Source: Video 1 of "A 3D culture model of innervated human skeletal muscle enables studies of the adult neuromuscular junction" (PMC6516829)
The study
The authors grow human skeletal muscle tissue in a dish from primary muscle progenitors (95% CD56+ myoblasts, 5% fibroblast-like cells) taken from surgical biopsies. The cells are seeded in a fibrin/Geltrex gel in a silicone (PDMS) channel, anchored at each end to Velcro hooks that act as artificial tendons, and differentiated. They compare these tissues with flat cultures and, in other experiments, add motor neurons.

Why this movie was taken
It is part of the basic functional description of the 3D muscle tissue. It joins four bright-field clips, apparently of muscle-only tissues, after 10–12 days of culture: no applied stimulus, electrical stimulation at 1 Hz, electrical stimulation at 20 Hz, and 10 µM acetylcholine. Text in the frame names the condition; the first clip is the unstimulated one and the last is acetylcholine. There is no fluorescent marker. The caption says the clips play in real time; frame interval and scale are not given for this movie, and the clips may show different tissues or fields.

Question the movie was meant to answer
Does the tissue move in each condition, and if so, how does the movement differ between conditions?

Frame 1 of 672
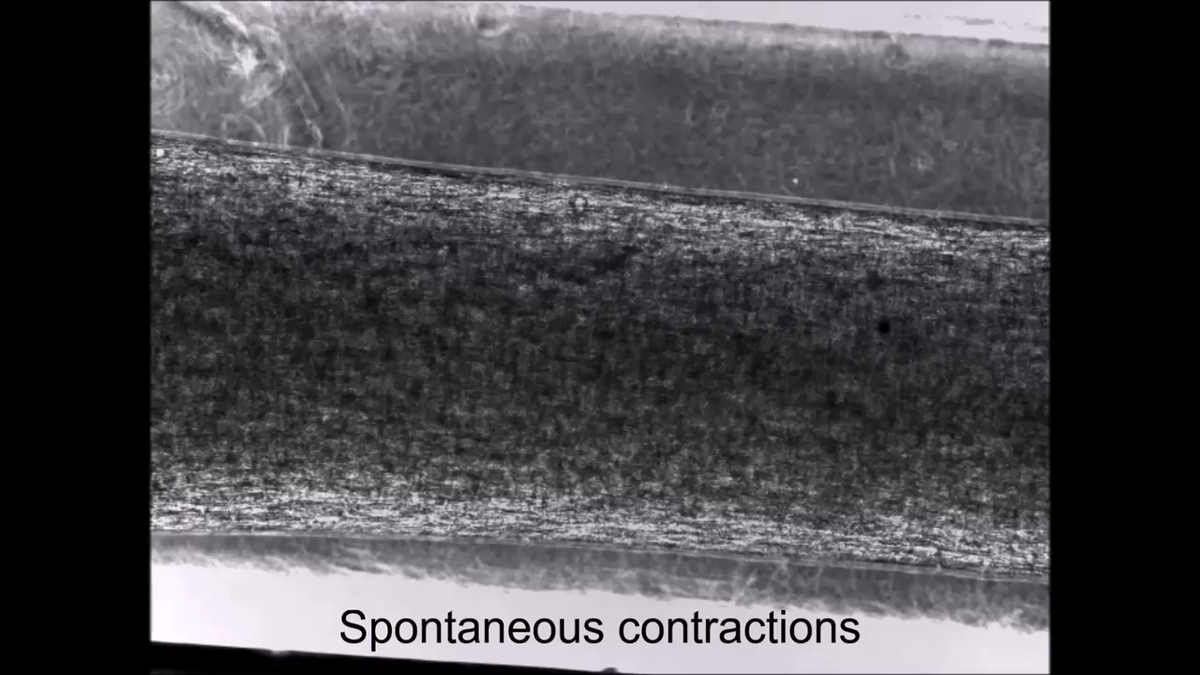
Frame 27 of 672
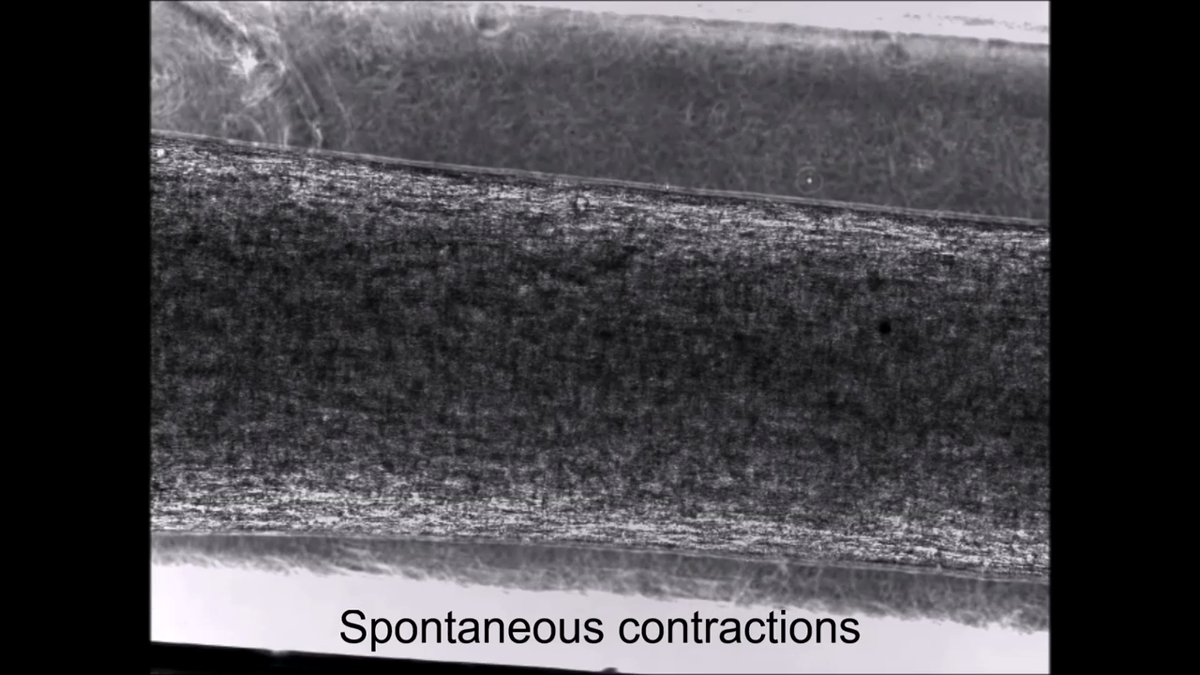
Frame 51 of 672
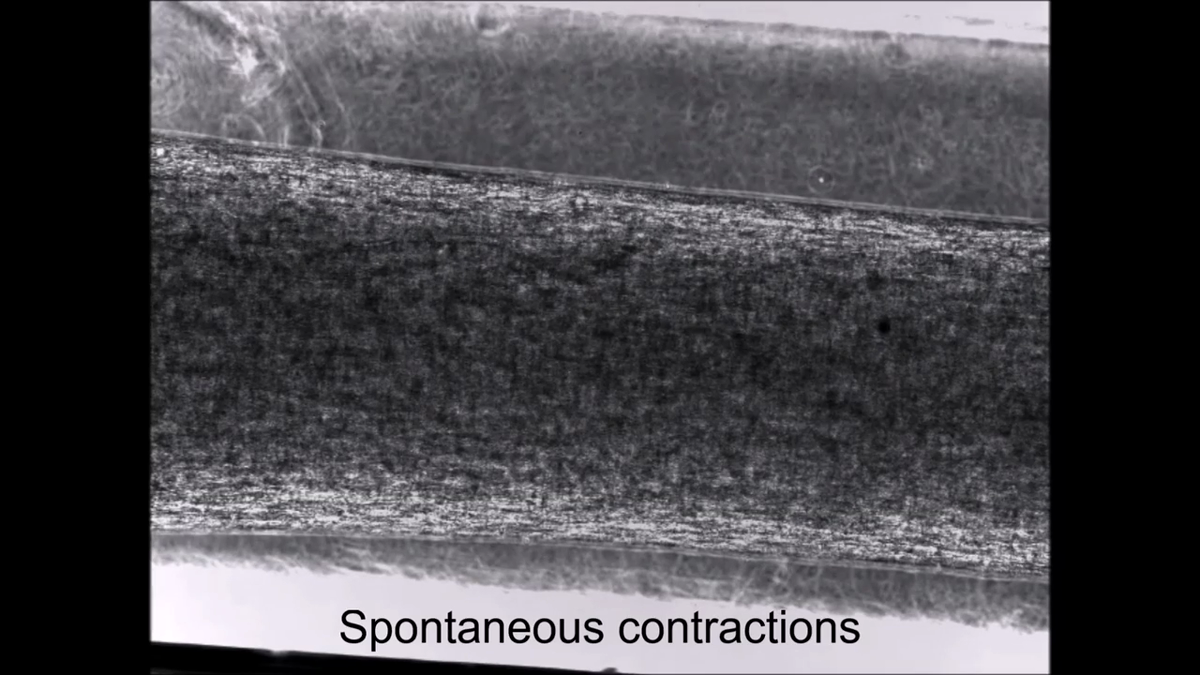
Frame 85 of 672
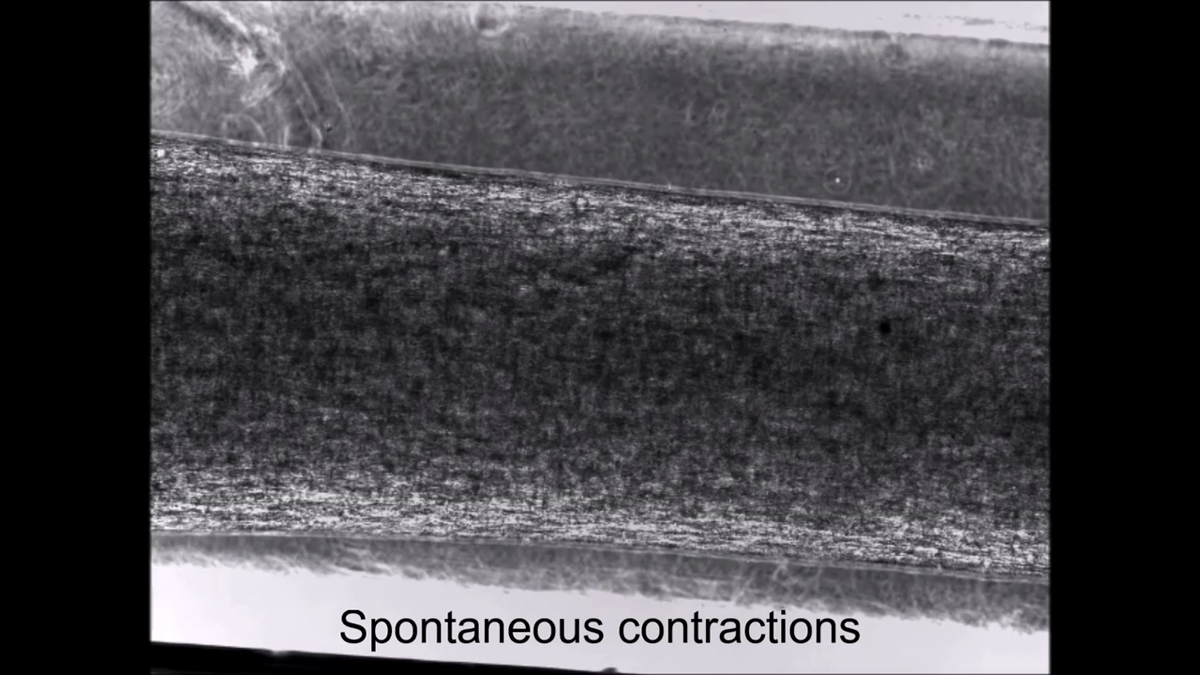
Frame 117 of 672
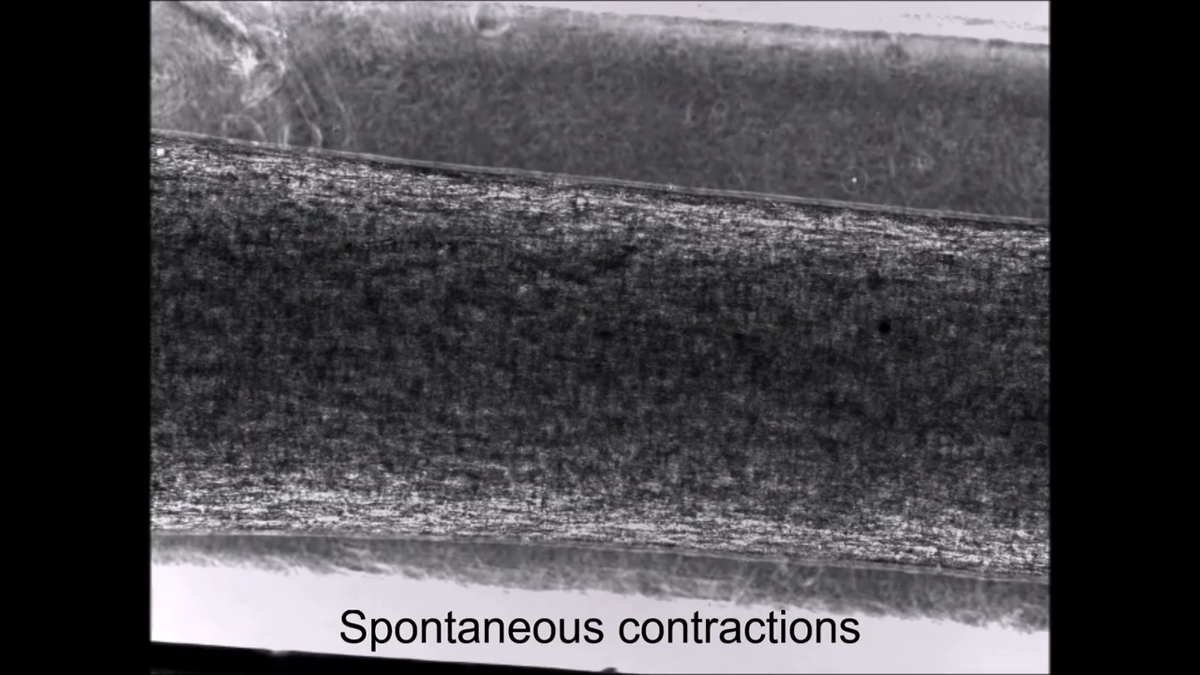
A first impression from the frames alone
Two movement rhythms in one nerve-free strip: lengthwise margin jerks and a slower sideways sway of the whole strip. Seen: lengthwise jerks of about 0.3% of strip width, fast out and slow back, occur every 11–17 frames and are strongest at one margin. The whole strip also sways sideways over about 20 frames, while the floor stays still. Inference: separate groups of myotubes may fire independently, some of them out of view. Skeletal myotubes largely lack the electrical coupling of heart cells, so independent firing is plausible. A local pacemaking group in human muscle without nerve or electrode would be worth locating. The sway could still include fluid motion.

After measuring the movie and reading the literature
Nerve-free muscle strip jerks and sways separately
In one unstimulated strip of lab-grown human muscle, tiny lengthwise jerks, strongest at one edge, occur alongside a sideways sway of the whole strip; the two are only loosely linked, but whether separate groups of muscle fibres cause them was not tested.

The decisive tests could not be run: there is no calcium signal, contraction block or inert strip for this clip. What follows is about one strip, in one clip of 89 sampled frames.

Muscle grown without nerves is known to twitch by itself. Here the strip makes lengthwise jerks of about 0.3% of its width, strongest at the margin beside the drifting particles. There are 11, usually 12-16 frames apart, fast one way and slower back; the difference between margins has a 13.2-frame period (p=0.001). The strip also sways sideways nearly as one body while the floor stays still. The sway is real, but its 20-frame rhythm is not established (p=0.07, and different in the two halves).

Do these come from separate fibre groups? Taken together, the two directions need two patterns (57% and 35%), whereas the 1 Hz paced strip needs one (99%). That alone does not show two muscle groups, because one group plus fluid sway would do the same. So I tested lengthwise motion alone. It is 92.9% one pattern, and 10 of 11 jerks carry both margins the same way: evidence for a single dominant group. A second lengthwise pattern remains, 0.079 pixel against 0.021 in the paced strip, and survives removal of the sway; 1 of 11 jerks moves the margins oppositely, and the sideways step is down in 8, up in 2 and near zero in 1. This favours a smaller second contribution, modestly.

Other strips at rest, in Video 4 and before 20 Hz and acetylcholine, barely move, so general vibration is unlikely. A floating particle's residual motion, however, correlates 0.46 with the sway, and the sway is symmetric, unlike a twitch. Fluid motion in this dish therefore remains open. Jerks and sway are also linked beyond chance. In another muscle-only tissue (Video 3), 3 of 3 segmented fibres brighten at different times, so unsynchronised firing can occur in this preparation; it was not seen in this strip.

The paper reports spontaneous twitches in this clip, and its Methods subtract 'spontaneously active fibers'; none of the seven figures I opened plots spontaneous movement. The nearest paper opened, PMC4337710, already describes spontaneous twitching of nerve-free human myobundles, while PMC5095645 records near-synchronous rat myotubes. What is left as new is a small measurement: jerks graded across one strip, loosely linked to a sway of unproven origin.

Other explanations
1. One contracting group makes the jerks; fluid or dish motion makes the sway: about 30%. It explains the two x-y modes without a second muscle group. For: y is uniform (99% one mode) and symmetric; a floating particle's residual y correlates 0.46 with strip y, which could mean shared fluid motion or the strip stirring the fluid. Against: other strips at rest do not sway, though dishes may differ; the smaller second x mode remains after sway removal.
2. One source with elastic or resonant coupling makes everything: about 10%. For: 92.9% of x in one mode; lagged x-y link. Against: y direction changes between jerks; the paced strip is one-dimensional, but may be another tissue.
3. Stage jitter, compression or repeated frames: under 3%; floor still, caption text sd 0.03 px or less.
4. A wave travelling along the strip: not favoured; x sd is 0.28-0.33 px in all columns; lag along the strip was not measured.

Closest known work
Nearest: PMC4337710 (passages opened). Human myobundles twitch spontaneously after 3-5 days of differentiation without nerve, rarely beyond 2 weeks, with spontaneous calcium transients. Same tissue kind and activity. Left as new: measured direction, regional gradient and loose x-y linkage in one strip.
PMC5095645 (passages opened): nerve-free rat myotubes fire spontaneously; expects mature myotubes to be electrically independent but records near-synchronous bursts in most cultures. Flat rat culture, electrical readout; it speaks against assuming independence.
PMC6141563 (passages opened): human myofiber sheets; no synchrony result in the passages.
PMC5760720 (abstract only): spontaneously contracting iPSC-derived myotubes.

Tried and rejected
My earlier claim that the 57/35% split shows at least two muscle sources: rejected, since sway plus one muscle group gives the same split, and x alone is 92.9% one mode. Floor motion in my first tile: strip edge included, corrected. A local contracting spot at the top margin: maps too noisy. Statistical independence of jerks and sway: no preferred phase (R 0.22, 11 jerks), but lagged regression shows a link. A 22-frame rhythm at the opposite margin: p=0.20. Video 10 pre-ACh window: the chosen spots show only the ACh onset. A check ended in a script error after listing events; rerun as a check.

